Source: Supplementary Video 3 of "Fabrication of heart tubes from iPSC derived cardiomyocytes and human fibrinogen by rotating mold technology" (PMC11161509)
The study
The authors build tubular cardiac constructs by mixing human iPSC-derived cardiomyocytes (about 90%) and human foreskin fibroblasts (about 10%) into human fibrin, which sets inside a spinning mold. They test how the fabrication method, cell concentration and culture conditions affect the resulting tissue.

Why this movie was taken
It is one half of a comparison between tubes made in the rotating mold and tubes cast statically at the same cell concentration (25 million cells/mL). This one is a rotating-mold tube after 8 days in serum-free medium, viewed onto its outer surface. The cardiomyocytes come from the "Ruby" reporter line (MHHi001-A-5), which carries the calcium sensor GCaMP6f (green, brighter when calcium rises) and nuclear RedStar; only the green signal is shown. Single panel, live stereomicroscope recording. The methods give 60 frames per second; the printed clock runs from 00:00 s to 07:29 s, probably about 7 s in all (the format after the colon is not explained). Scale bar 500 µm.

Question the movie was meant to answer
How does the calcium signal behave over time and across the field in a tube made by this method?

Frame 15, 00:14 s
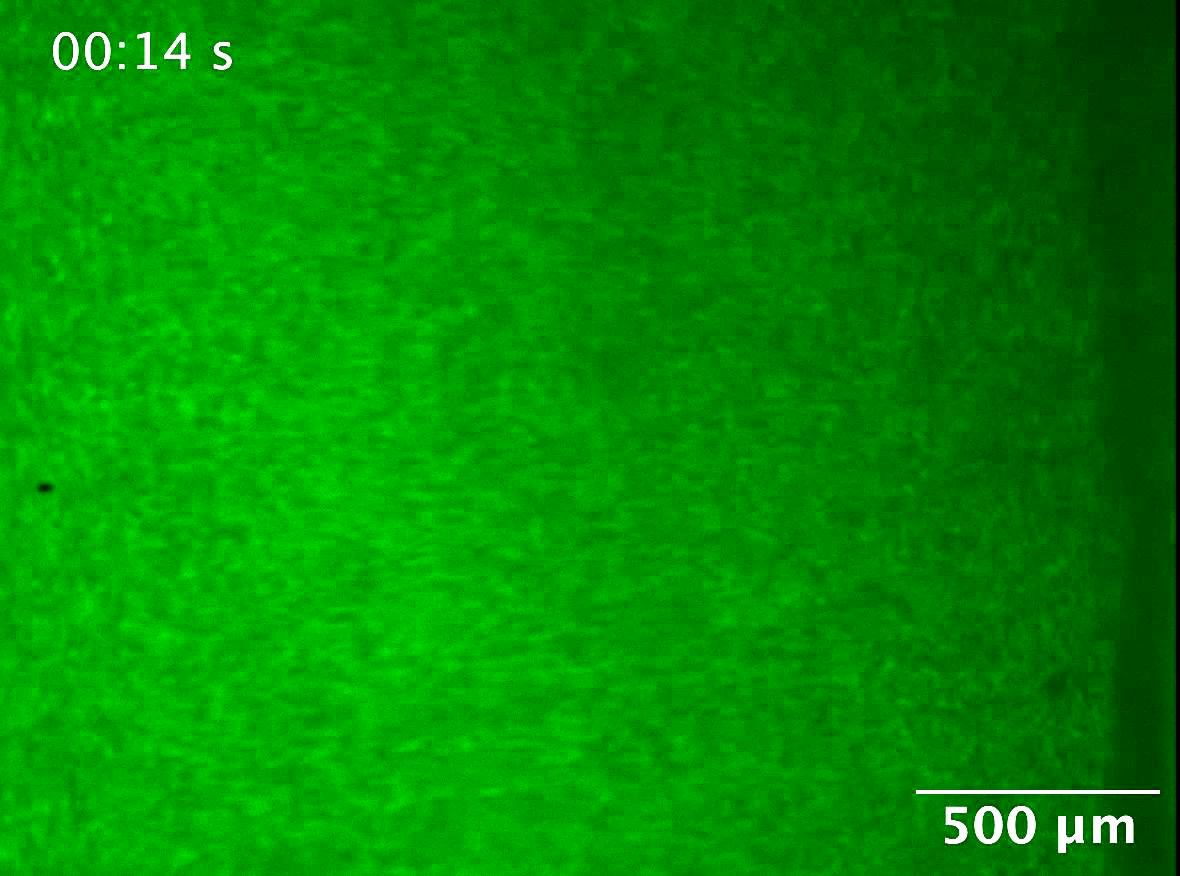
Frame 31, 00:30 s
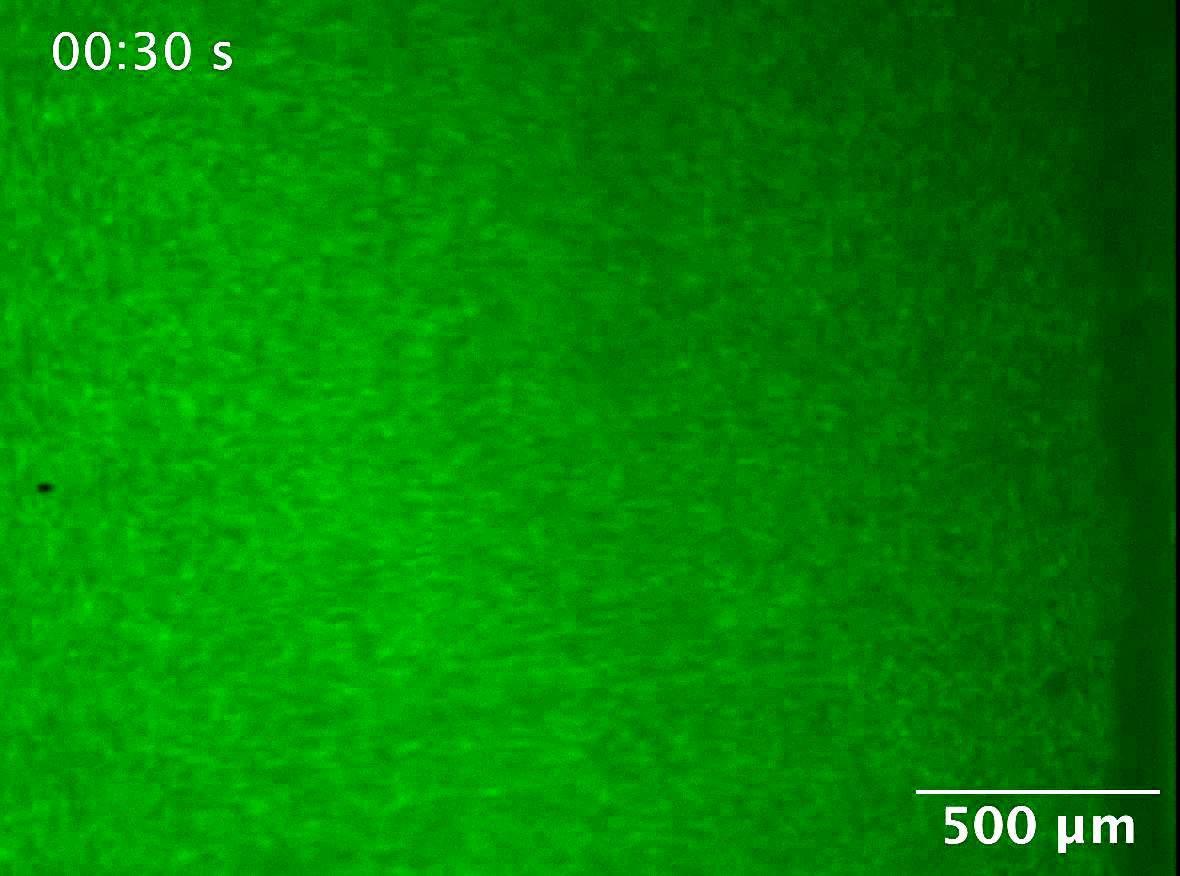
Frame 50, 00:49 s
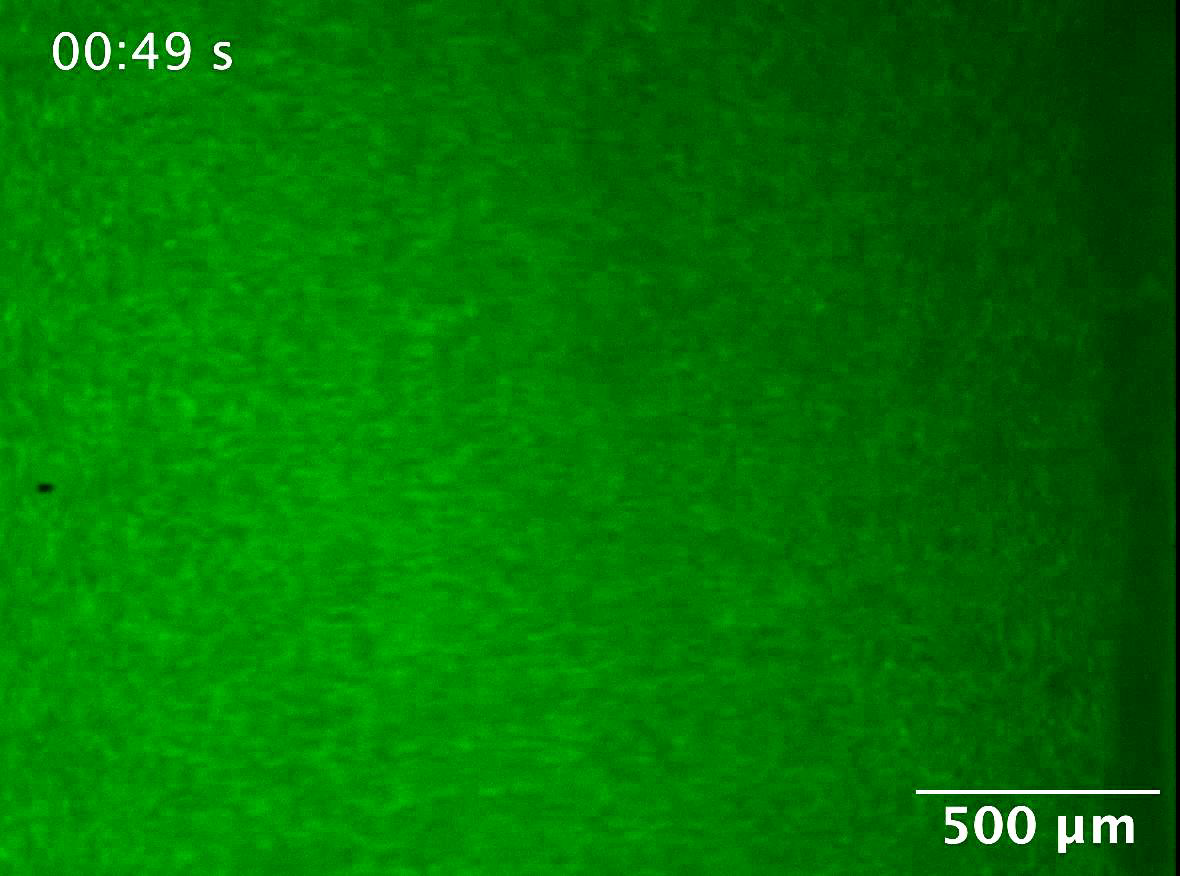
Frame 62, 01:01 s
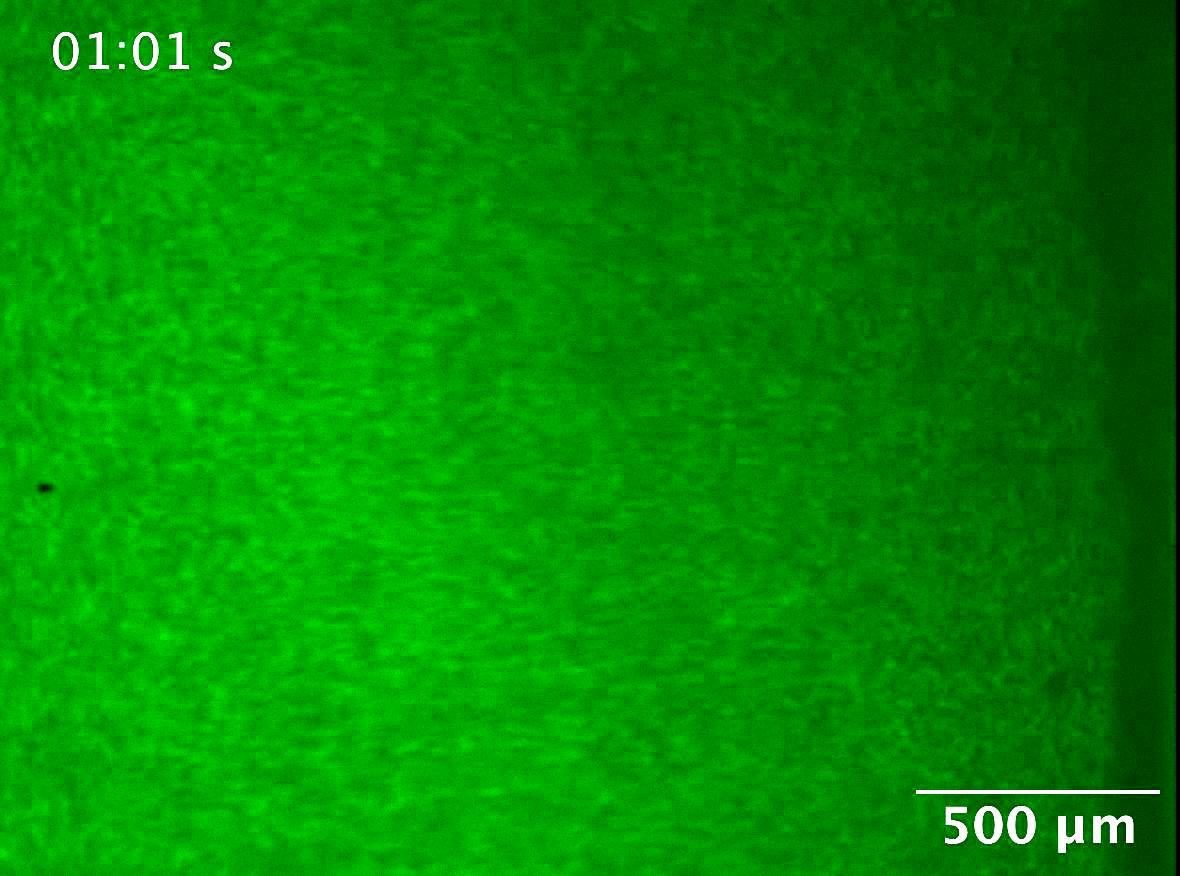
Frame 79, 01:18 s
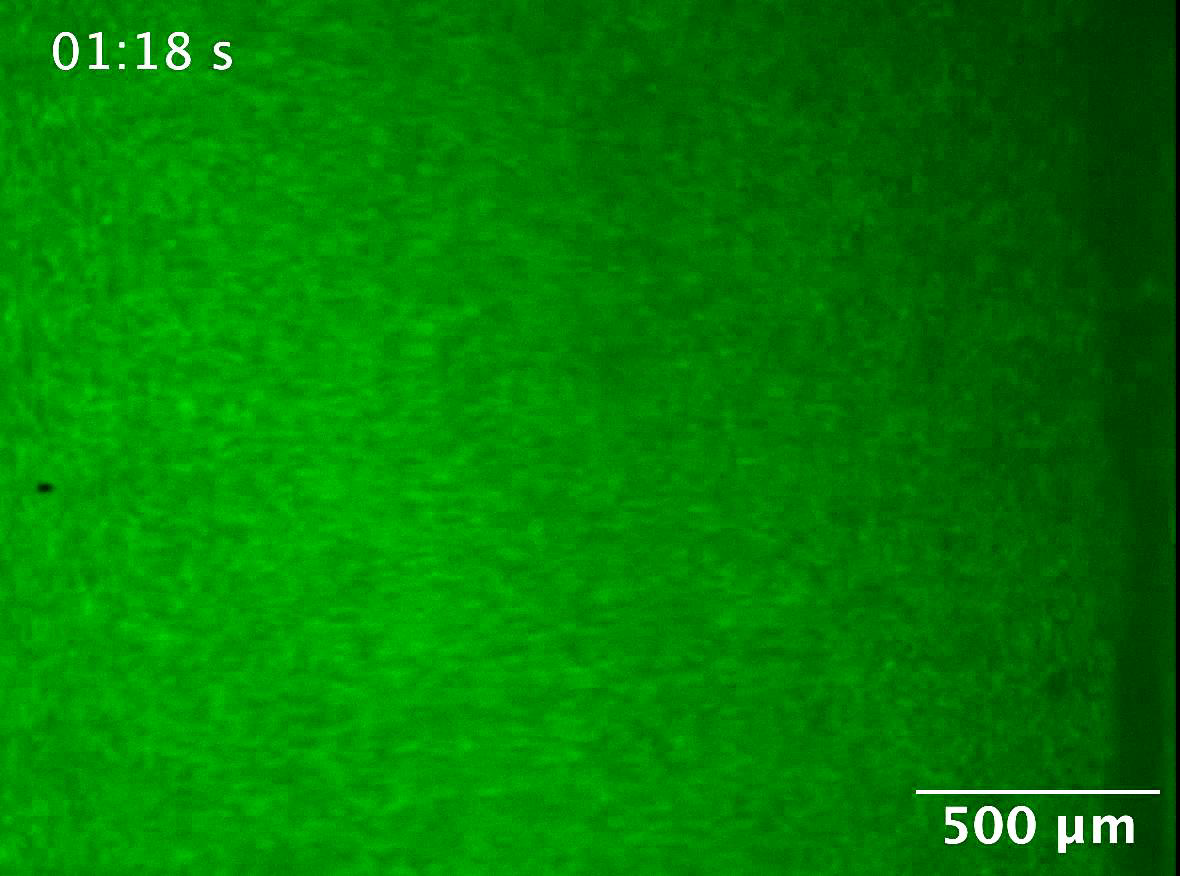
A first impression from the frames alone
Calcium activation repeats the same end-to-end order in all nine beats. Seen: the leading end rises and falls first and the far end follows in every beat; the partly activated images near 02:33 to 02:40 and 04:14 to 04:21 show it best. The notes put the lag at about 80 ms over about 1.2 mm. Inference: excitation enters repeatedly from one side through coupled cardiomyocytes, and conduction is slow. Main alternative: extended to the full field height (about 1.8 mm), the same lag would be about 120 ms, close to the 0.15 s image refresh. A camera that exposes lines in turn could therefore produce most of the lag. The opposite, smaller lag in a sister tube (noted earlier) argues against a purely fixed camera effect, if the same camera was used.

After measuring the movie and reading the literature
Each beat crosses the heart tube slowly
In the one lab-grown human heart tube filmed here, which its authors call synchronized, the calcium signal of every measured beat starts at the lower left of the view and reaches the top about a tenth of a second later; slow spread of excitation is the likely but untested cause, and the camera may add to the delay.

What cannot be settled comes first. Nothing in these files measures the camera's line delay, and nobody paced this tube, so the lag is seen but its cause and exact speed are untested. The count is one tube.

The paper uses this movie to show that cardiomyocytes packed by a rotating mold beat as one. They share one rhythm but not one moment. The lower left leads and the top follows in 9 of 9 fitted beats; without any fit, the bottom is ahead of the top in 8 of 8 scored rising images, and the left ahead of the right along the bottom in 6 of 8, with 2 tied.

The picture changes only every 154 ms, about the size of the lag. Because beats and images drift against each other, folding fills in the time course, and simulated lags come back correctly, including zero. Top-left trails bottom-left by 104-122 ms; on the right the lag is 57-69 ms. Decay follows the same map as the upstroke, more noisily. Per-beat values carry a sampling error of up to about 30 ms.

A camera reading lines in sequence gives every point in a row the same delay. Here left and right agree near the top, but along the bottom rows the right trails the left by 46 ms (41-51). The sister tube has the opposite vertical order in 3 of 3 fitted beats. A line delay is therefore not the whole story. Against my reading, the front lies parallel to the pixel rows over the upper third and on the right, just as a line delay would draw it, and the movies refresh at different rates (154 and 143 ms), so equal settings are not assured. Camera delay may still be a large part of the vertical lag.

The claim also needs reshaping: activation bulges from a lower-left corner rather than sweeping end to end. Apparent speed is 1.3-2.6 cm/s, against 4-7 in the sister.

Slow conduction through immature coupled cells is the likeliest cause; a phase gradient among oscillators is not excluded. The paper partly contains the finding: Fig 4h plots staggered traces from this movie but the text says only synchronized. Elsewhere it is ordinary: PMC9583221 reports 1-3 cm/s in day-7 monolayers and 5-6 cm/s in day-7 engineered tissue. What is left is a caution that similar traces in a 2 mm field do not show that a whole tube beats together. A calibrated, faster recording with point pacing would decide.

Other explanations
1. Line-by-line camera readout. As the whole cause: rejected for the lower-left pattern (46 ms within rows), and weakened by the reversed sister tube if camera and orientation were the same. As an important contributor to the vertical lag: about 40%; up to about 76 ms per frame height could in principle be camera. For: row-parallel isochrones in the upper third and right. No independent test in the files.
2. Sampling, aliasing or display: under 3% as the cause. Simulated zero lag returns zero; images swap within one file frame. It does produce the false beat-to-beat alternation.
3. Motion or focus: under 3%; displacement at most 0.35 px against a roughly 20% brightness change. Focus was not measured separately.
4. Regional calcium kinetics without propagation: about 7%; less likely because upstroke and decay follow the same map.
5. Coupled oscillators with a phase gradient: about 15%; not separable without pacing.
6. Anisotropy as reason for slow vertical spread: untested. Texture is weakly horizontal (coherence 0.12-0.37 fine scale, 0.03-0.21 coarse); compression may contribute.

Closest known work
Nearest: PMC9583221 (opened, passages), optical mapping of spontaneous and paced human stem-cell cardiomyocytes; day-7 monolayers 1.2-3.1 cm/s, day-7 engineered heart tissues 5.4-6.0 cm/s, 14-18 cm/s by day 28 in atrial and ventricular types; in composite tissue the pacemaker end leads. Same: slow early conduction, activation from one end. Differs: strips and monolayers, proper mapping. Left as new: only that a rotating-mold tube wall shows an ordered lag.
Source PMC11161509 (opened, passages): stagger plotted in Fig 4h, unremarked.
PMC10693443 (opened): spontaneous calcium wave along printed strips, day 14, 16 cm/s; faster.
PMC8086556 (opened): layered patches, maximum 22-26 cm/s at week 1; faster.
PMC5496874 (opened): bioprinted patches, isochrone maps, 'relatively slow' conduction attributed to immaturity.
PMC7844414 (opened): control monolayers 9-11 cm/s.
PMC7070090 (opened): circulating calcium waves in tissue rings.
PMC7031392 (opened): search terms gave no match.

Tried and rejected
Beat-to-beat alternation of the bottom-left time: tied to the 5.5-image sampling pattern. White frame 342 and the frame 200-202 flicker: file artefacts. Circumferential alignment as the cause: texture too weak. Motion: at most 0.35 px. A flat end-to-end front: rejected by the lower-left bulge. Independent line-delay test: none available (no lamp flash or camera turn). Literature search for a rolling-shutter artefact in cardiomyocyte velocity: nothing relevant.

